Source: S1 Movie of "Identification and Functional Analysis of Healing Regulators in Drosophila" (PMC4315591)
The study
The authors dissect wing imaginal discs (epithelial sacs with a columnar and a flat peripodial layer) from late third-instar Drosophila larvae, cut them with tungsten needles, culture them outside the animal, and look for genes that act in wound repair.

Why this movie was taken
It is part of the basic description of the culture assay. It shows one incised disc, with no gene knockdown, in MM3 medium supplemented with fly extract and gently flattened under a coverslip. Red is FM4-64, a membrane dye; green is GFP driven by a puckered (puc) enhancer (pucE69-Gal4, UAS-GFP), an indirect reporter of JNK signalling. There is one panel with both colours overlaid. Confocal imaging, one time point about every 10 min; the printed clock runs from 0 to 54,000 s (15 h). The methods say recording began after 5 h of incubation, so whether clock zero is the time of cutting is unsure. No scale bar is shown.

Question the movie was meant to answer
What happens to the cut tissue over time in culture, and does puc reporter signal change, when and where?

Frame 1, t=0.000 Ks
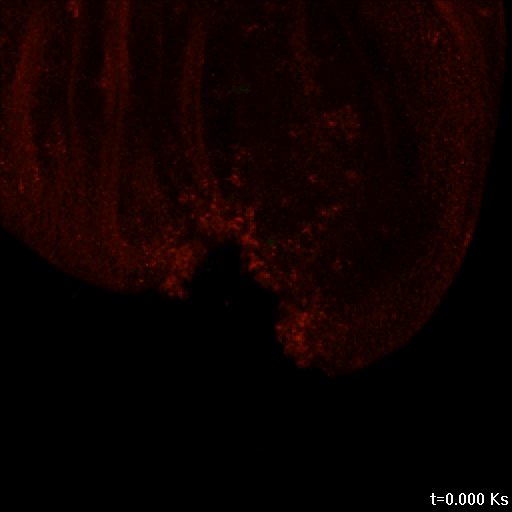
The wing disc is a closed epithelial sac: a thick, folded columnar sheet that will make wing and thorax, covered by a flat peripodial layer. Cells in each sheet are held together by junctions and sit under tension, so a cut through the margin pulls open and leaves free edges where columnar and peripodial cells have lost their neighbours. Work in discs and embryos shows that such edge cells activate JNK, which drives actin cable assembly, protrusions and zippering of the edges. JNK also induces puckered, a phosphatase that restrains JNK itself, so the puc reporter marks cells that have received the signal, with a delay while Gal4 and then GFP are made.

Here the wound is open: a deep notch interrupts the otherwise smooth disc margin, while the epithelial folds beside it remain intact. FM4-64 is concentrated along the ragged cut edges, probably in damaged or rounded cells and debris, or in membrane crowded together and internalised there. The puc reporter is almost silent, with only a faint spot just behind one wound flank and another deeper in the disc. Either JNK has barely been engaged or GFP has yet to accumulate; the uncertain time since cutting prevents choosing between them.

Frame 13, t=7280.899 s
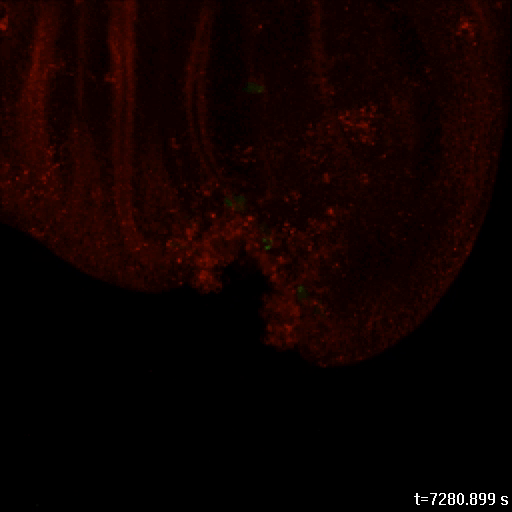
The wound edges are drawing together: the notch has narrowed by about 40% in two hours and become shallower as its apex advances outward. The approach is gradual and unequal. The flank beside the folds advances first, and the lip of the opposite flank joins after about 4,500 s. The folds next to the advancing flank shift far less than its edge, so that edge is closing relative to the tissue behind it. Contraction of an actin cable or pulling by edge protrusions could drive this, but neither is labelled; the tissue behind the opposite flank also shifts a little, so relaxation of the flattened disc could contribute.

The puc reporter is now rising in a few patches just behind the cut, consistent with JNK activity: first along the flank away from the folds (the first flank to be labelled), then behind the notch apex and farther along that same flank. The flank that moves first is therefore not the one that lights up first. The first patch brightens, nearly disappears, then returns as small dots, perhaps because cells moved through the focal plane or fragmented. The deeper spot also strengthens, and may be reporter activity unrelated to the wound. Closure starts while GFP is still sparse, but GFP lags JNK, so this cannot show which came first.

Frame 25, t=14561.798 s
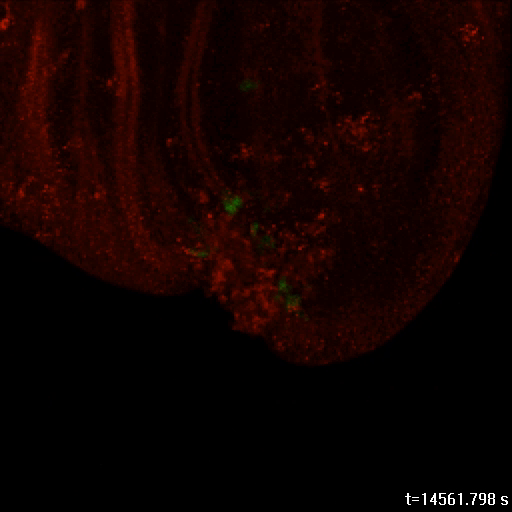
FM4-64-rich tissue now bridges the wound: no open gap remains in this plane, though the margin is still ragged and dented. The notch shortened from its apex outward while the flanks converged, and most of the remaining gap was lost between about 10,000 and 13,500 s. This order fits zippering, but an edge cable or crowding of rounded cells and debris could also contribute. The neighbouring folds barely shift, which makes relaxation of the whole disc less likely. The bridge is not evidence of a continuous epithelium: the labelled patches on the two flanks are still well apart, and damaged cells may form a temporary plug between them.

Puc reporter accumulates as the gap fills, consistent with sustained JNK activity. The apex patch brightens and compacts, the outer patch on the first-labelled flank, away from the folds, spreads into two, and a weaker one appears on the opposite flank. Another flares, then dims and splits, probably through cell movement or focus. These groups lie behind the ragged edge, whereas the deeper spot does not keep rising, supporting a separate origin.

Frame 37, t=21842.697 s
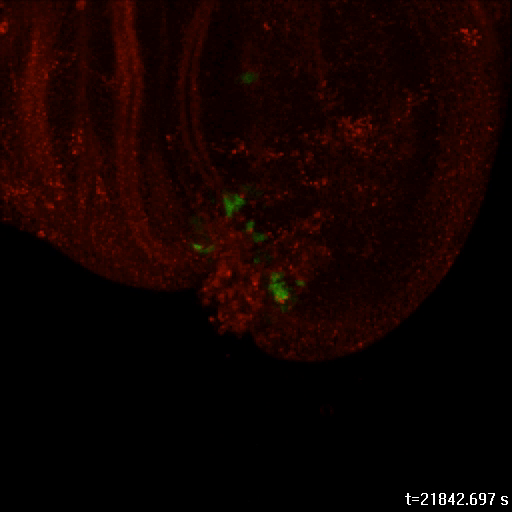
Living cells bordering the wound are building up puc reporter, while the material filling the notch stays unlabelled and is squeezed into a compact, outward-bulging plug. The outer patch on the first flank brightens most, mainly after about 17,000 s, the apex patch enlarges steadily, and the opposite flank's weak patch becomes distinct. Together with smaller groups between them, they form a broken rim around the plug. Rising GFP means that synthesis outpaces loss, consistent with recent JNK activity, though stable GFP could outlast the signal. The deeper spot also brightens, by about half, much less than the roughly threefold rise at the wound; this small gain need not reflect wounding.

The plug's rounded, FM4-64-rich bodies are probably damaged cells and debris that no longer express the reporter; in other wounded wing discs, JNK-dependent signalling promotes extrusion of dying cells [PMC6925126]. The flanks edge inward and the plug's base narrows modestly, much more slowly than the earlier closure, so the surrounding tissue may be pushing it out. The reporter-positive flanks remain separated by the plug, and a continuous epithelium is not yet evident.

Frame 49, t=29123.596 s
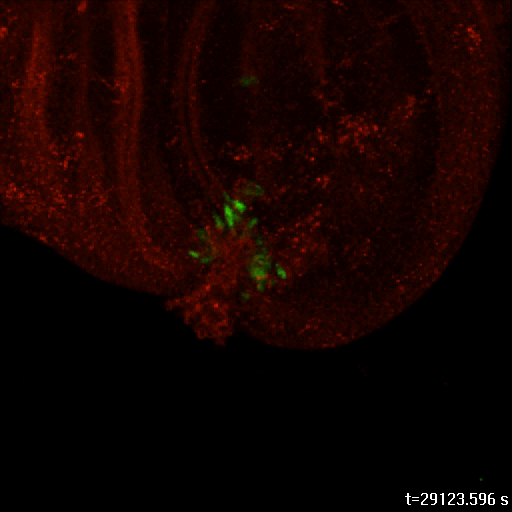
The puc-positive cells are gathering into a tighter rosette around the wound and lengthening toward its centre. The outer group on the first flank travels inward and toward the apex, cutting its distance to the apex group by about a third, while the apex group hardly moves. From about 25,500 s the apex patch resolves into brighter, spindle-shaped cells pointing at the wound. The opposite flank gains a few labelled cells but does not advance, and the outer group spreads without clearly brightening.

Radial stretching suggests that the cells are being pulled or are crawling inward, probably by an actin cable or protrusions; tall columnar cells tilting into the optical plane could look similar. Inside the rosette, FM4-64 becomes smoother and less granular, perhaps as living tissue replaces debris. The unlabelled plug narrows and shifts outward toward the opposite flank, while the first flank's margin draws inward, supporting expulsion by converging tissue. Epithelial continuity remains unproven. The deeper spot does not join this rise.

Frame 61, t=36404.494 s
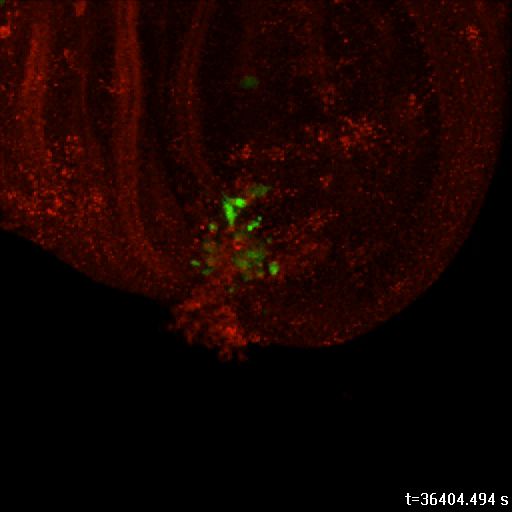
The puc-positive flanks are converging across the wound: the outer group on the first flank moves inward until the unlabelled centre of the rosette has lost about 40% of its width, with most of the shift done by about 33,000 s, while the apex cells hold their place. This fits continued contraction or crawling of wound-edge cells, though tissue flow or tilting remains possible. The outer group becomes diffuse and dims while it moves, then regains its brightness by the end, so the dip is better explained by spreading or a passing loss of focus than by GFP being lost. The apex spindles and a rounded cell behind the outer group brighten, and faint reporter begins to show between the apex and the outer group from about 34,500 s.

Beside the apex, one labelled cell brightens and then appears as a string of small dots by the end, perhaps fragmenting or extending thin processes; FM4-64-rich bodies also appear within the rosette late on, possibly dying cells or engulfed debris.

The plug enlarges, loosens and spreads outward over the first flank's margin, so its earlier narrowing was not lasting. Expulsion by converging tissue could explain this, as could swelling of dead cells. Continuity of the epithelium is still unproven.

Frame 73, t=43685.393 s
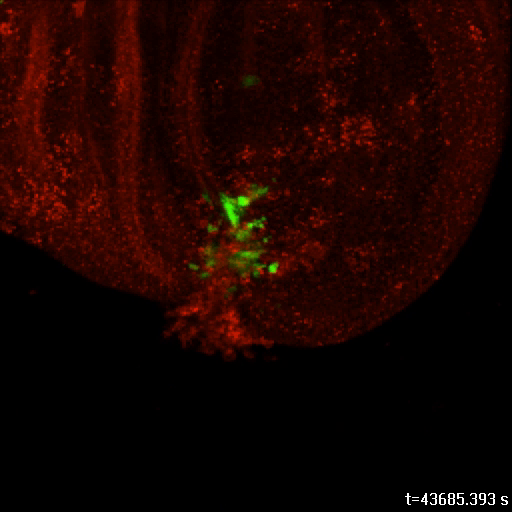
The wound has moved from convergence to consolidation: the puc-positive flanks shift only slightly, but the cells between them fill in with reporter. The faint patch between the apex and the outer group strengthens steadily, more than doubling and becoming distinct by about 40,000 s, which makes the rim on that side more continuous. The apex cells and the group just behind them brighten too, a faint labelled cell emerges on the apex's other side, and the flank beside the folds also brightens. GFP is therefore still being made late, consistent with JNK activity continuing or recruiting further cells, although labelled cells rising into focus could contribute. The outer group breaks up into streaks pointing across the wound, perhaps stretched cells or protrusions.

The dotted cell beside the apex persists rather than disappearing, which weakens the idea of rapid death, though retained fragments remain possible. The unlabelled plug frays and splays outward without obvious expulsion from the tissue, more like loosening debris. A narrow, weakly labelled strip still separates the flanks, so epithelial sealing is unproven. The deeper spot stays flat over this interval, so the rise at the wound is not a general brightening of the reporter signal.

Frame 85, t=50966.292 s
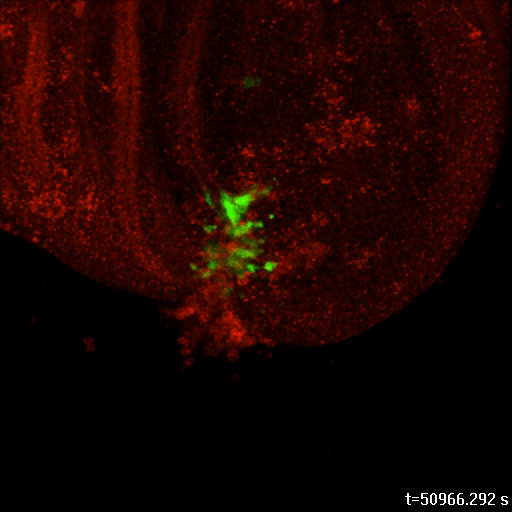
The wound is holding its converged shape while its labelled rim fills in from both flanks and the dead plug begins to come apart. The flanks move little, so the fast contractile or crawling phase appears over in this plane. Puc reporter still rises, mostly before about 48,000 s. The group on the flank beside the folds brightens by more than half, catching up with the outer group opposite, and the strip between them narrows and is no longer free of reporter, reaching about a third of the flanks' level. Cells may be extending across it, though blur from bright neighbours could contribute. The apex cells fill in from a spindle plus a rounded neighbour to one nearly continuous wedge, the neighbour drawing out into an arm, and the faint cell on the apex's other side brightens. JNK activity is probably persisting there, though stable GFP and cells spreading or shifting in focus could contribute. The deeper spot gains much less.

The dotted cell beside the apex consolidates into a short bar, with one dot left separate, which fits a stretched cell shedding a fragment or a process seen in cross-section.

The unlabelled plug frays into rounded bodies, and similar bodies become more numerous in the medium from about 47,000 s, so debris is probably being shed. Unlabelled material remains outward of the rosette, and epithelial sealing is unproven.

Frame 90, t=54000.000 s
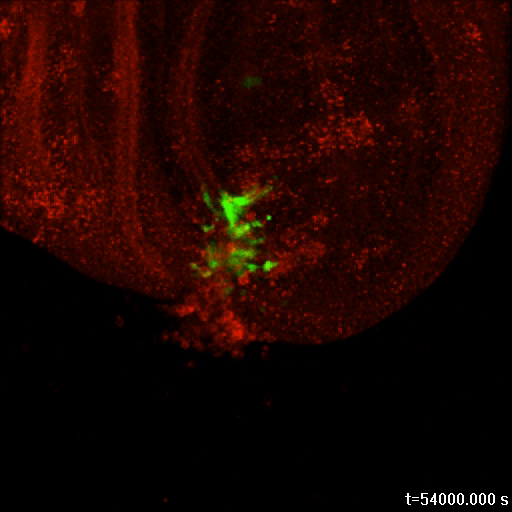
The repair has reached a plateau in this plane: the puc-positive rim keeps its position and nearly constant overall brightness, so neither further contraction nor a new wave of reporter expression is evident. The apex wedge with its arm persists, and the streaks of the outer group blur together slightly, no more than small cell-shape or focus changes would produce. Steady GFP does not show that JNK is still active, because stable protein could mask a falling signal, and the brightest cells may be saturated.

The plug is still losing material. Around 52,000–53,000 s the chain of rounded bodies hanging from its outer end breaks up and rearranges, and isolated bodies drift in the medium, supporting passive shedding of dead cells while the plug's core stays attached.

By 15 h, the open notch has become a narrow, bridged wound with reporter confined mainly to its border. The deeper spot remains separate and shows no further rise. Only a narrow, dimmer band still divides the labelled flanks, and unlabelled plug material persists outward of them. Neither closeness of the flanks nor reporter in that band demonstrates a continuous epithelium; a junctional marker would be needed.

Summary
The wing disc is an epithelial sac whose cut cells must rejoin across a gap. In other studies, edge cells activate JNK, which promotes actin remodelling and closure and induces puckered, its own inhibitor. Here the wound begins as an open notch with almost no puc reporter (0 s). The notch narrows by about 40% by 7,300 s, the flank beside the folds leading, and is bridged by FM4-64-rich material by 14,562 s, while reporter remains dim and patchy.

Bordering cells then accumulate GFP. By 29,124 s they form a rosette of elongated cells, and the outer group on the flank away from the folds moves inward until about 33,000 s. The unlabelled plug, probably dead cells and debris, bulges outward. From about 34,500 s the labelled rim fills in with little further convergence, first between apex and outer group, then on the fold-side flank. Position and brightness have levelled off by 54,000 s while the plug sheds rounded bodies. Cables, protrusions and junctions are unlabelled, so what pulls the tissue, and whether the epithelium sealed, remain unknown.

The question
The movie answers this partly. The tissue clearly changes: the open notch at 0 s is bridged at 14,562 s, and the labelled flanks are closer by 43,685 s. By 50,966 s only a narrow, weakly labelled band divides them, with unlabelled plug material outside, so healing is far advanced but not shown to be complete. Closure is not automatic in this culture: in the companion movie of a TCP1ζ-knockdown disc the notch stays open throughout, though genotype, markers and cut differ.

The puc reporter clearly rises: almost absent at 0 s, patchy at 14,562 s, strong at 29,124 s, and brighter and more continuous from 43,685 s to the end. It stays mainly in wound-border cells. One deeper spot, present from the start, also brightens severalfold, but gradually and on a different schedule, so not every rise need be a wound response. Onset of JNK activity cannot be timed, because GFP lags and the time of cutting is unsure; stable GFP also hides any decline. One disc, without an uncut control, cannot show that JNK drives closure.

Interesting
First, the gap is bridged when wound reporter is only about 5% of its final level. Early closure may need little JNK transcription, or GFP may simply lag; I am unsure. A faster JNK sensor, filmed from the moment of cutting with and without JNK inhibition, would separate these.

Second, convergence is lopsided, and the leading side changes. The fold-side flank advances first, before about 4,500 s, whereas after bridging the labelled group on the opposite flank does most of the moving. So the folds do not simply anchor their side; the two phases may use different forces or cell layers, which is a guess, and coverslip flattening or cut shape could contribute. Cuts at different positions, with laser ablation to measure tension in each phase, would test it.

Third, labelled cells lengthen toward the wound and later appear as streaks across it. They may be crawling or being pulled, although tilted columnar cells could look alike; I am moderately confident of the alignment, less of the cause. Three-dimensional imaging with actin and junction markers would decide.

